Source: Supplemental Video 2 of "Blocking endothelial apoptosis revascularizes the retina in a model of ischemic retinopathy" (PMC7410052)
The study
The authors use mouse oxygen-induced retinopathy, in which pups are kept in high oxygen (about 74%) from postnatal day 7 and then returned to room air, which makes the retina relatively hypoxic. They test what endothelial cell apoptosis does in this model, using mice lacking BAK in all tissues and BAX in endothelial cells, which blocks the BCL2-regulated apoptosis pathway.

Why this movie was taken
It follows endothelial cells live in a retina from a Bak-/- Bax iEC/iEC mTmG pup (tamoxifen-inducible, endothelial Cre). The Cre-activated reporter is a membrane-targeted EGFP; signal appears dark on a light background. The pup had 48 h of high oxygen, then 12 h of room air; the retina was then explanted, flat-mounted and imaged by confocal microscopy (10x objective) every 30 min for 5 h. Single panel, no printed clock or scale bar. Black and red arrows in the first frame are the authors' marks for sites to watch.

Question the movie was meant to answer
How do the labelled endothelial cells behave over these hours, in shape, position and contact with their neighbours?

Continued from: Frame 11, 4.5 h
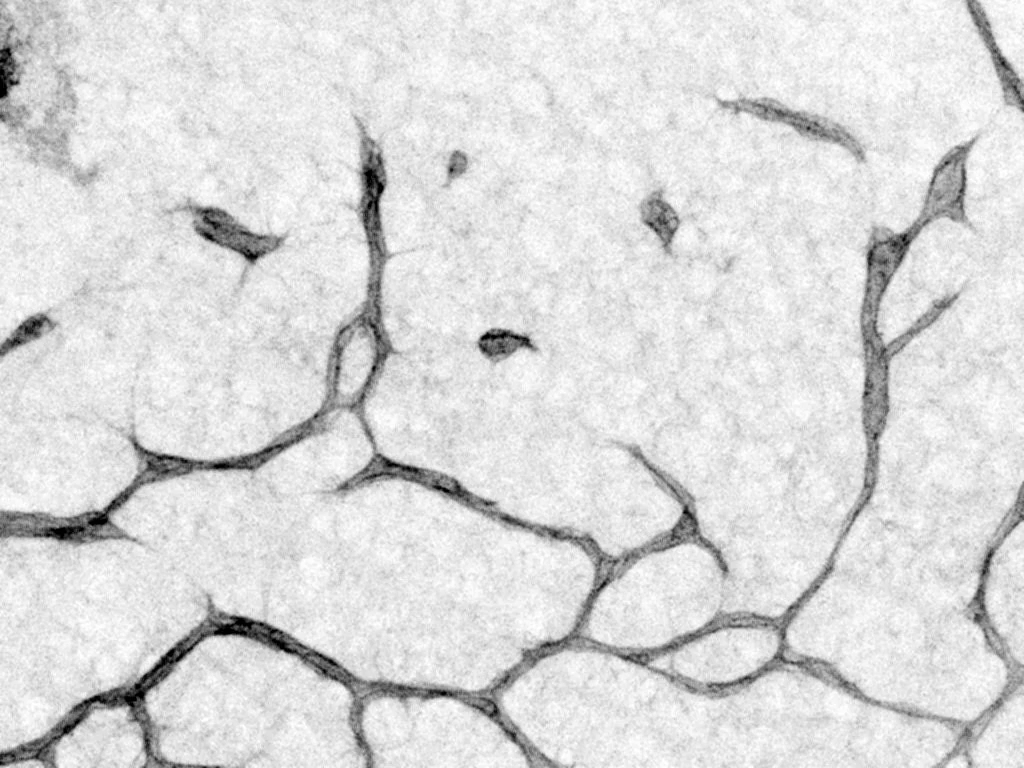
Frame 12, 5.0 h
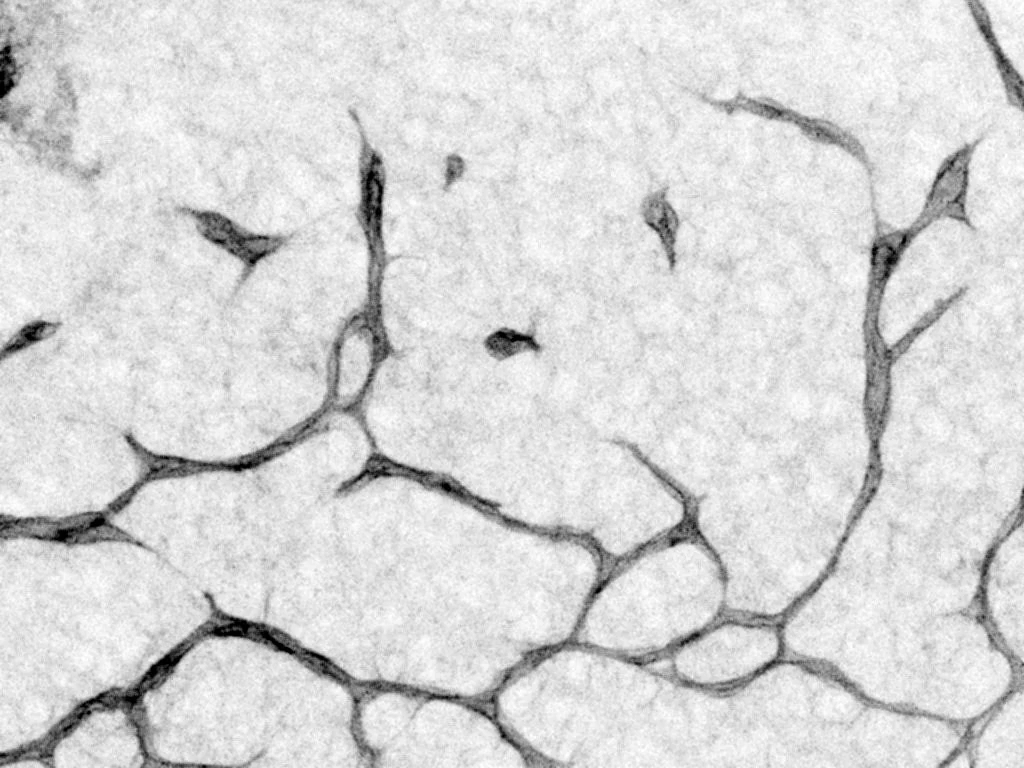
The surviving endothelial cells are converting probing into connections. The spiky cell's second process, joined to the neighbouring plexus loop by only a faint thread at 4.5 h, now reaches it clearly, so this once-separate cell spans two vessels and closes a new mesh. The elongated isolated cell again joins the bend of the long branch, along the route where its faint thread ran at 4.1 h and was lost at 4.5 h; the thread is now stronger and continues the cell's tapered, bent end, so the detached cell probably sent it. The facing filaments of the strand corner and plexus bend now appear joined by a faint thread, favouring guided approach over chance, though it is as tenuous as the lost 0.9 h bridge.

The red-arrow bridge persists while its tip cell's sideways process shortens and thickens. The former teardrop cell, still forked at its front, extends a filament toward the branch above the loop, without clear contact.

Over five hours, the cells kept motile shapes and some reconnected, probably because blocked apoptosis preserved them for renewed VEGF signalling. Without an apoptosis-competent comparison or perfusion, neither that cause nor functional vessels is shown here.

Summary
Retinal endothelial cells normally depend on VEGF: high oxygen suppresses it, capillaries retract and many cells die through BAX/BAK. Here that route is blocked, and 12 h of room air has probably restored VEGF. At 0 h, membrane-EGFP shows a connected plexus, truncated branches and detached, mostly compact cells. By 0.9-1.8 h the cells extend fine, often transient processes: a bridge at the red-arrow gap appears at 0.9 h and is gone by 1.4 h, and the long branch's tip touches the vessel ahead at 1.4 h but stops short of it by 2.3 h. From 2.3 h sprouts also arise along vessel sides, and the spiky detached cell's tether to the plexus thickens and then holds. The red-arrow gap is bridged again at 3.2 h; this bridge thins at one end at 4.1 h but stays continuous to 5.0 h. The elongated detached cell's thread to the long branch is faint at 4.1 h, undetectable at 4.5 h and clear at 5.0 h. By then the spiky cell spans two vessels, closing a new mesh, and another faint thread links two facing vessels. Probing is therefore common, and lasting attachment rarer. I saw no clear fragmentation or division.

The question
The labelled cells change from blunt or rounded to pointed, forked or elongated, extend and withdraw processes, shift modestly, and form new apparent contacts, including reincorporation of detached cells. The movie answers this clearly for shape and partly for position and contact. The best evidence is the spiky cell (0, 2.7 and 5.0 h), the red-arrow gap (0, 1.4, 3.2 and 5.0 h) and the elongated cell (2.7, 4.1, 4.5 and 5.0 h). Uneven drift and half-hour sampling limit migration measurements and hide how some bridges began. The opening image is held for two frames, so the first step is really about 0.5 h and the early labelled times run up to 0.4 h late; the order of events is unaffected. Junctions, lumens and flow are not shown. Without an apoptosis-competent control or a viability marker, the movie cannot show that blocked apoptosis causes this behaviour.

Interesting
1. Receiving vessels seem to take part: the plexus forms a corner toward the spiky cell (0.9 h), and the loop's base extends toward the red-arrow tip (3.2-4.1 h). Attraction could be mutual, or tension could pull corners out after contact. I am moderately sure of the shapes, less of the cause. Imaging every minute with LifeAct and laser-cutting the tethers would separate these.

2. Detached cells become active at different times; the smallest stays round until about 4.5 h. They may differ in injury, mitochondrial state or local VEGF. I am fairly sure of the timing in these few cells, not the reason. Mitochondrial-potential dyes, a VEGF-response reporter and VEGFR2 inhibition would test this.

3. Lost contacts are often retried at the same sites: the red-arrow gap, the elongated cell's thread and the facing filaments, though the long branch's tip had not regained its contact by 5.0 h. Leftover basement-membrane sleeves, or unlabelled microglia or astrocytes, could guide them. This is a guess. Collagen IV staining after imaging, a Cx3cr1 reporter and microglial depletion would test it.

